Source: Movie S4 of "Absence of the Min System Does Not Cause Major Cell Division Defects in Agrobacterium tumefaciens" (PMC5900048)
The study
The authors delete the minC, minD and minE genes, singly or together, in this rod-shaped bacterium, which elongates from one pole. They examine cell shape, constriction sites, FtsZ position and chromosome segregation. In E. coli, MinC inhibits assembly of the division protein FtsZ, MinD activates MinC, and MinE displaces MinC and MinD from the membrane.

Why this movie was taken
It follows FtsZ over time in live cells lacking minE (ΔminE). A plasmid constitutively expresses FtsZ-GFP at a low level (green); cell bodies appear dark in phase contrast (grey). Cells grow on an agarose pad of minimal medium. Single panel, one image every 10 min, 30 frames (about 290 min). No clock or scale bar is visible in the frames seen.

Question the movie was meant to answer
In cells without MinE, where is FtsZ-GFP as the cell grows, and how does its position relate to where, and whether, the cell constricts and divides?

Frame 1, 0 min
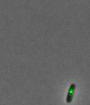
A single *Agrobacterium* rod is starting out with its FtsZ already gathered at one place. FtsZ is a tubulin-like GTPase whose filaments form a ring under the membrane, recruit the wall-building division machinery and mark where the envelope will constrict. In this species other work shows that the wall grows from the new pole, FtsZ collects there, and it then moves to near midcell before division, so the ring has to be placed in a cell that lengthens unevenly.

In E. coli, MinD on the membrane activates MinC against FtsZ, and MinE keeps clearing both from the membrane, leaving midcell least inhibited. Without MinE, inhibition should spread and block division there. Whether *Agrobacterium* depends on MinE in the same way is what this ΔminE cell can test.

Here FtsZ-GFP forms one compact focus close to midcell, slightly nearer the pole that faces the open pad, with weaker signal through that half and little in the other. So losing MinE has not prevented FtsZ from assembling in this cell. The outline shows no clear constriction, so the focus could be an early ring or a cluster not yet committed to division. Which pole is growing cannot be told from one frame.

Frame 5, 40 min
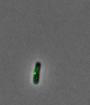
The cell is growing without dividing, and its FtsZ stays assembled near the middle. It lengthens by roughly 15% over 40 min, with smooth sides and no furrow, so constriction has not visibly begun. FtsZ-GFP remains a compact spot near midcell at most time points. It is faint at 20 min and distinct again by 30 min, which could be filament turnover or a change of focus.

The spot sits against one side, then the other, rather than crossing the cell as a band. An incomplete ring seen from different sides as the cell rolls could explain this, but so could cell movement between the two exposures. That uncertainty also weakens my earlier reading of one half as richer in FtsZ, because the difference does not persist.

The persistent spot suggests that any inhibition spread by losing MinE is too weak to keep FtsZ off midcell here. In *Agrobacterium*, other cues probably help position it. The growing pole is still unclear.

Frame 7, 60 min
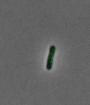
The cell keeps elongating while its FtsZ assembly becomes harder to see. It gains roughly another 10% in length over 20 min, so wall synthesis continues without division. The compact FtsZ-GFP focus fades to a weak midcell spot at 50 min, and by 60 min to a faint patch along one side, slightly off centre, with diffuse signal through much of the cell.

FtsZ filaments exchange subunits within seconds in other bacteria, so a partial ring could loosen and re-form between images taken 10 min apart. The whole signal is dim, however, and the cell has shifted on the pad, so defocus could hide a ring that is still there. I would not yet call this disassembly caused by unchecked MinCD.

The outline now bends slightly near midcell, with a hint of narrowing. This may be the start of constriction, but the weak FtsZ patch does not clearly coincide with it, and a simple bend would look similar. A deepening furrow with FtsZ returning there would settle it.

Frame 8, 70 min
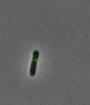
FtsZ has probably gathered again into one compact band, about two-fifths of the way from the pole that was nearer the initial focus. A small patch there is about twice as bright as the cell body beside it, as it was over the early foci, so FtsZ-GFP explains it better than cytoplasm thinned by a furrow. More diffuse signal covers the central part of the cell, with less toward both poles. Some FtsZ may therefore still be loosely gathered or soluble, although coarse colour compression would also smear a narrow band.

After the dispersed signal at 60 min, this means that the assembly can loosen and re-form within 10 min, or that it has come back into focus. The band lies about 40% farther from the opposite pole than the initial focus did. FtsZ has therefore stayed roughly central as the cell grew, rather than over the same stretch of wall.

Whether the cell is constricting cannot be told. The outline looks slightly narrow at the band, but the bright signal itself lightens the cell edge there. The cell has lengthened by about 6%, so growth continues and division is not complete.

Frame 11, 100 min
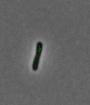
The cell keeps growing and now carries a shallow waist, but active constriction is not shown and no clear FtsZ ring is visible. It lengthens by roughly 13% over 30 min. By 100 min the waist can be seen from both sides, just off midcell toward the pole nearer the initial focus, and is about a fifth slimmer than the two halves. A simple bend would not narrow the cell from both sides. Yet the waist is no slimmer than at 80 min, whereas a working division septum should deepen.

The waist also gives a mark for growth. Its distance from the pole far from the initial focus stays about the same, while the segment on the other side lengthens by roughly a fifth. If the waist is fixed in the wall, the pole nearer the initial focus is the growing one, as unipolar elongation predicts. The waist then lies close to where the starting cell ended on that side, so it may mark the join between old and new wall instead of a division site.

The bright FtsZ patch of 70 min is gone. The remaining FtsZ-GFP is too weak, and its tint too poorly refreshed between images, to say that it moved from one half to the other. FtsZ may be dispersed, or defocus may hide a faint ring.

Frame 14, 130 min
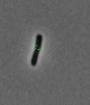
FtsZ has gathered into a narrow band across the waist, but the cell is not clearly constricting. FtsZ-GFP is faint and unfocused at 110 and 120 min. At 130 min a thin bright line crosses the cell about 46% of the way from the pole nearer the initial focus. The line has the brightness FtsZ-GFP adds elsewhere in this cell, so it is more likely a ring or partial ring than a split between halves. Its spill beyond the edge is probably compression. Spread filaments may have condensed into a tighter ring, as they do before constriction in *Bacillus subtilis* (PMC8079713), or a ring hidden by defocus may have come back into view.

FtsZ and the waist now coincide, which they did not clearly do at 100 min. The waist had hardly slimmed by 120 min, and at 130 min the bright line crosses the cell edge, so any new furrow beneath it cannot be measured. The two halves kink slightly against each other, but dark cytoplasm still seems to join them. FtsZ could be starting septal wall synthesis here, or the ring may not yet be committed to it.

A ring can therefore be placed near midcell in this cell without MinE, whether or not it goes on to divide there. The cell lengthens by about another 10%, so growth has not stopped.

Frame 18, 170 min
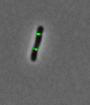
FtsZ leaves the waist and builds two new assemblies, one in each half of the cell. At 140 min a thin FtsZ-GFP band still crosses the waist, nearly as bright as at 130 min, and a fainter patch already lies in the lower half. By 150 min the waist band is gone. A broad zone has formed in the upper half, nearer the pole that held the initial focus, with a weaker patch below. The upper zone tightens by 160 min, and by 170 min both are bright bands, about 22% and 67% of the way from the upper pole. Sharper focus may add brightness, but not these new positions. Filaments probably exchanged subunits through the soluble pool and condensed at the new sites.

The middle is still slightly slimmer, much as at 120 min, so the waist band did not visibly drive a furrow. The cell lengthens by roughly 13%. Either the halves are nearly divided but still attached, each preparing its next division, or the first site has stalled and this is one unseparated cell with two rings.

From 150 min the lower site keeps a steady distance from the lower pole, close to the distance at which FtsZ sat during the first 40 min, as expected if that pole does not grow. The upper band would then lie in wall added since the start. Without MinE, FtsZ can evidently still form ordered bands away from the poles.

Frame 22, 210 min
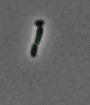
The cell has divided off-centre at its upper FtsZ ring and is probably finishing a second division at the lower one. The upper ring contracts to a bright spot at 180 min. By 190 min FtsZ-GFP has left that site and the short end compartment lies crosswise. It turned within 10 min and its span fits its former length, so it probably snapped free and pivoted; a swelling or branching pole would change more slowly. The lower site follows: FtsZ tightens into one spot at 190 min, fades by 200 min and is gone at 210 min, leaving a narrow, offset junction that may still be joined.

This order suggests that each ring guided inward wall growth, then disassembled as the site closed. Weak diffuse FtsZ-GFP remains mainly in the middle compartment, which lengthens most, by about a quarter.

The midcell waist never split, so of my 170 min alternatives, one undivided cell with two rings fits better. Without MinE, this cell can divide, but at misplaced sites that give unequal products.

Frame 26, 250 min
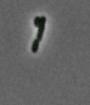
The cell has resolved into three unequal daughters, and only the middle one grows strongly. The short daughter swings from crosswise at 210 min to lying alongside the middle cell's upper end by 230 min, where it stays. The elongating middle cell probably pushes past it, which supports the earlier snapping reading, although a remaining envelope link at their contact is possible. At the lower junction, the two ends now overlap side by side at 250 min, so separation there is probably complete.

The middle cell's visible length rises by roughly a third, partly because its upper end was hidden at first, while the other two barely lengthen. Off-centre division may have shared chromosomes or growth machinery unequally, but no DNA marker tests this. Both middle-cell ends were made by division, so either could be growing.

FtsZ-GFP brightens near the middle cell's upper end only at 230 min, then is weak and diffuse. No lasting ring has formed, so the next division site is not yet set.

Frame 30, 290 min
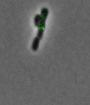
The middle daughter has begun assembling FtsZ for what may be its next division, again off-centre. Its FtsZ-GFP is weak and diffuse until 280 min, mostly outside the narrow lower third. By 290 min it gathers into a bright, patchy zone about two-thirds of the way from the upper end. Sharper focus may exaggerate the brightness, but not the off-centre position. The cell is slimmer just below the zone, but that segment was already narrow, so constriction is not established.

This cell also lengthens by nearly 30%, against little growth in its sisters. Its upper end slides steadily past the short daughter while the stretch from there to the lower junction stays similar. Of the two ends I left open at 250 min, the upper is probably growing, unless the short daughter slid.

Without MinE, this lineage still assembles FtsZ and divides, but a division here would again be unequal, suggesting MinE helps position FtsZ rather than permit its assembly.

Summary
FtsZ filaments gather under the membrane and direct inward wall growth, while *Agrobacterium* elongates from a pole. In this ΔminE cell, FtsZ-GFP starts as a compact focus near midcell (0 to 40 min) and then becomes mostly weak and dispersed as the rod lengthens, apart from a compact band at 70 min. A shallow waist is present near midcell by 100 min. FtsZ crosses it as a thin band at 130 and 140 min, but the waist never visibly deepens or separates. Growth is mainly on the upper side of the waist, so the upper pole is probably the growing one. By 170 min FtsZ occupies two bands instead, about 22% and 67% of the way from that pole. FtsZ tightens to a spot at the upper site at 180 min and the lower at 190 min, then leaves each. The short end compartment pivots by 190 min, and the lower junction has probably separated by 250 min, giving three unequal daughters. Only the middle one then elongates strongly, and FtsZ gathers off-centre in it by 290 min. MinE loss therefore probably disturbs FtsZ placement, with assembly and division still possible.

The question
The movie answers partly. FtsZ-GFP is central early (0 to 40 min) and again at 70, 130 and 140 min, dispersed for much of the growth between, and in two off-centre bands at 170 min. The cell separates where those bands formed: FtsZ condenses and departs (180 to 210 min) as the daughters come apart (190 to 250 min). FtsZ at the midcell waist did not lead to division there, so a ring at a narrowing did not guarantee separation. At 290 min FtsZ is again off-centre, without established constriction. In the wild-type movie of the same study, the first cell keeps one ring at about 55% of its length and divides there. These are single lineages, and defocus may hide faint rings, so this cannot show how often misplacement happens or prove that MinE loss causes it.

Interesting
First, the midcell band seems to be abandoned for two new sites. A ring may be reversible before septal synthesis commits; I am moderately sure, since the band is seen in only two images. The waist beneath it may be no furrow but the join of old and new wall. Imaging FtsZ with a septal protein and a fluorescent D-amino acid, every minute, would test this.

Second, the middle daughter outgrows its sisters after 210 min. In wild-type *Agrobacterium* both cells normally resume growth at the poles made by division (PMC8416486), and each end daughter has such a pole. They may lack a chromosome or an active growth pole. The growth difference is fairly clear, its cause a guess; labelled origins, a DNA stain and pulse-labelled wall would separate these explanations.

Third, the early focus, the lower band and the 290 min zone all lie at a similar distance from the lower end of their cell, which is probably the non-growing end. FtsZ might be placed relative to that end, or in a nucleoid-free gap that forms there. Confidence is low because this is one lineage and the growing end is inferred; longer imaging with a wall pulse-chase and DNA marker would help.

